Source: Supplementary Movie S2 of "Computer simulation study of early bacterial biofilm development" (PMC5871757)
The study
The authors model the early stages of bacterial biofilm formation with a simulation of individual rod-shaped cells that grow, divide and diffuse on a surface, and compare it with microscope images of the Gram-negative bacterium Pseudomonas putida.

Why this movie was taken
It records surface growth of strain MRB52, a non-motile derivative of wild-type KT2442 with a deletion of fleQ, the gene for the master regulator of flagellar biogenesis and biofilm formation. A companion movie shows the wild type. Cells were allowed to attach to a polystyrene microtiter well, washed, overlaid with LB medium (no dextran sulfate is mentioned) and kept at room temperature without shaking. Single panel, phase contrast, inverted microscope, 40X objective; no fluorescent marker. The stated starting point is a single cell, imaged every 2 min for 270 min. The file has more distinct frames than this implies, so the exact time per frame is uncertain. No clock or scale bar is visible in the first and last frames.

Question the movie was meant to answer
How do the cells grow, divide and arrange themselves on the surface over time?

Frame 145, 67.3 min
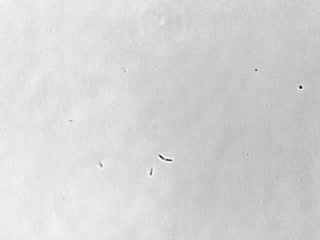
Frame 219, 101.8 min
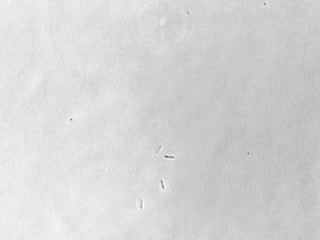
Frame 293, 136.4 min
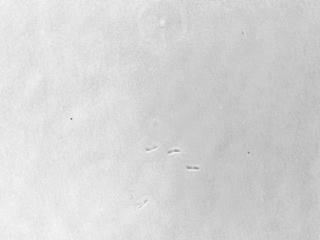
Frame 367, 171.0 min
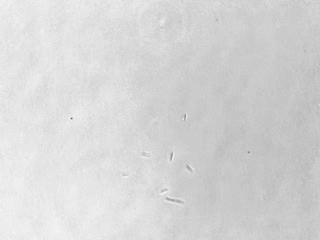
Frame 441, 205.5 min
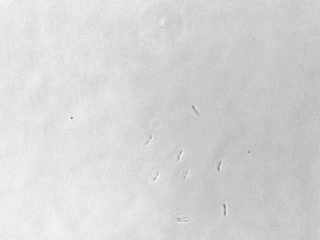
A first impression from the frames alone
Cell separation is uncoupled from growth and septation: one pair stays linked for about 50 labelled minutes and keeps elongating. Seen: all four pairs show a mid-cell gap by about 125-131 min. Three come apart between about 141 and 167 min. The fourth is still one straight unit at 171 and 177 min, roughly twice the length of a free daughter, and is two rods by about 178 min. The same skew recurs in round three: most pairs are apart by 237-248 min, while two still move as long linked units at 270 min. Known: amidases and Tol-Pal cut the last septal wall and outer-membrane links in other Gram-negative bacteria. Inference: this last cut varies between genetically alike cells and is not timed by cell length, so a minority of pairs stays as short chains. The background does not mention it. In a strain that cannot hold kin by adhesion, a delayed cut is the main thing keeping sisters together.

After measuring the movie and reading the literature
Some sister bacteria stay joined while growing
In one small bacterial family filmed on a surface, one of four sister pairs stayed joined longest and kept growing at the normal rate to about one and a half times the usual separation length, but the film cannot show whether the cells had already finished dividing.

The tests that would settle the interpretation, cytoplasm closure and cutting-enzyme mutants, cannot be made on a phase-contrast film. What follows concerns timing and length in 14 linked units of one colony.

A rod-shaped bacterium that has built a wall across its middle must still cut it, and its outer membrane, before the sisters part. Here cells hardly stick to the surface, so parted sisters drift off and the moment is easy to see.

The observation holds. The file shows each image six times, so it has 97-98 real images and uncertain minutes. The four second-round cells parted 26, 31, 35 and 43 images after their own birth. D, the slowest, tumbled as one unit throughout, which rules out two loose cells. It lengthened as fast as A and was about 20 px long when last linked, against 12 for A and B.

The contrast is softer than first described. From a clear gap to parting took 10, 6, 20 and 23 images, so C was nearly as slow as D, and with a looser threshold the four delays are almost equal, 17-25. The founders also stayed notched for a long time. Of 8 third-round units, 6 parted by image 89 and 2 were still linked at the end.

Was the final cut late, or the septum itself? The evidence is divided. D's gap appeared with the others', but it was partial and did not deepen, and D never folded clearly. D1, one of D's daughters, parted after only 16 images at the usual length, as though its cycle had run on during the linkage; yet size control after a late septum predicts the same. The other daughter, D2, did not keep the schedule. It folded at its middle, straightened and stayed joined, which suggests a hinge between closed cells. I put late final cutting at about 50% and stalled constriction at 38%. No enzyme or cause is tested.

In S5 the same strain shows many two-lobed units and a few partings, not counted; wild-type S1 gives only one usable pair. Neither tests the spread.

The source text from offset 22,500 on, Figs. 2, 5 and 6 and the supplement do not report it; the model parts sisters as soon as length doubles. The nearest paper opened, on E. coli DNA-break repair, shows late completion of division with normal growth. What remains new is small: an unforced example in P. putida, with three extreme units of 14, two of them mother and daughter.

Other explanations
1. Slow or stalled constriction, D being one notched cell until late: about 38%. For: partial, non-deepening gap, no clear fold in D, and two long daughters, one dividing early as size control predicts. Repairable DNA breaks in E. coli delay completion of division with little effect on growth rate and with length at the start of cytokinesis unchanged (PMC6959608). Against: D2 and 1 of 2 founders visibly fold at mid-cell while linked, so at least these look closed.
2. Wall cut on time but sisters held by surface polymer, as in P. aeruginosa without PslG: about 8%. For: it holds growing sisters end to end. Against: this strain is attachment-deficient and parted cells drift off.
3. Two separate cells end to end: about 1%. Against: over 20 images of large turns as one unit.
4. Artefact of held frames, focus or identity: about 3%. Held frames change minutes, not ratios. Focus changes gap depth. D was isolated and followed in every image from k34 to k63.

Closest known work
Nearest, opened in part: PMC6959608, E. coli with repairable DNA breaks: completion of division is delayed while growth rate and length at initiation of cytokinesis stay the same. Same pattern; differs in species, an induced lesion and population data. Left as new: only an unforced example with lineage timing in P. putida delta-fleQ, in one colony.
PMC12132463 (opened in part): wild-type Myxococcus xanthus divides the outer membrane after the wall, without chains. Same idea of a late outer cut; no delay spread in the passages read.
PMC9075953 (opened in part): P. aeruginosa lacking PslG makes chains held by PSL. Same look; a mutant and a polymer cause.
PMC9460563 (opened in part): P. putida ftsZ-knockdown filaments grow at a control-like rate. Same growth without division; a septation block.
Abstracts only: PMC12440217, PMC6638016, PMC4458516, amidases and Tol in separation.
No P. putida measurement of this delay was found in the searches.

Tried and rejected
Automatic bend angle failed its control: young rigid cells scored a median of 37 degrees, gapped A cells 8, so only folds visible by eye are used. Segmentation alone merged neighbours at k53-58 and k66-69; identities were checked by eye. D1b at k80 (16.8 px) is two sisters merged. My first comparison of D1's 59-image total with a 55-64 range is withdrawn in that form: lineages of the other round-3 units were not resolved, so the range is only roughly 55-68 and excludes the still-linked D2 and E. D1 and D2 are interchangeable at k67-69, both being D's daughters. S1 cannot serve as a delay control. The claims that delayed cutting is what keeps sisters together, and that delays are not timed by length, were not tested; the number of pairs is too small.

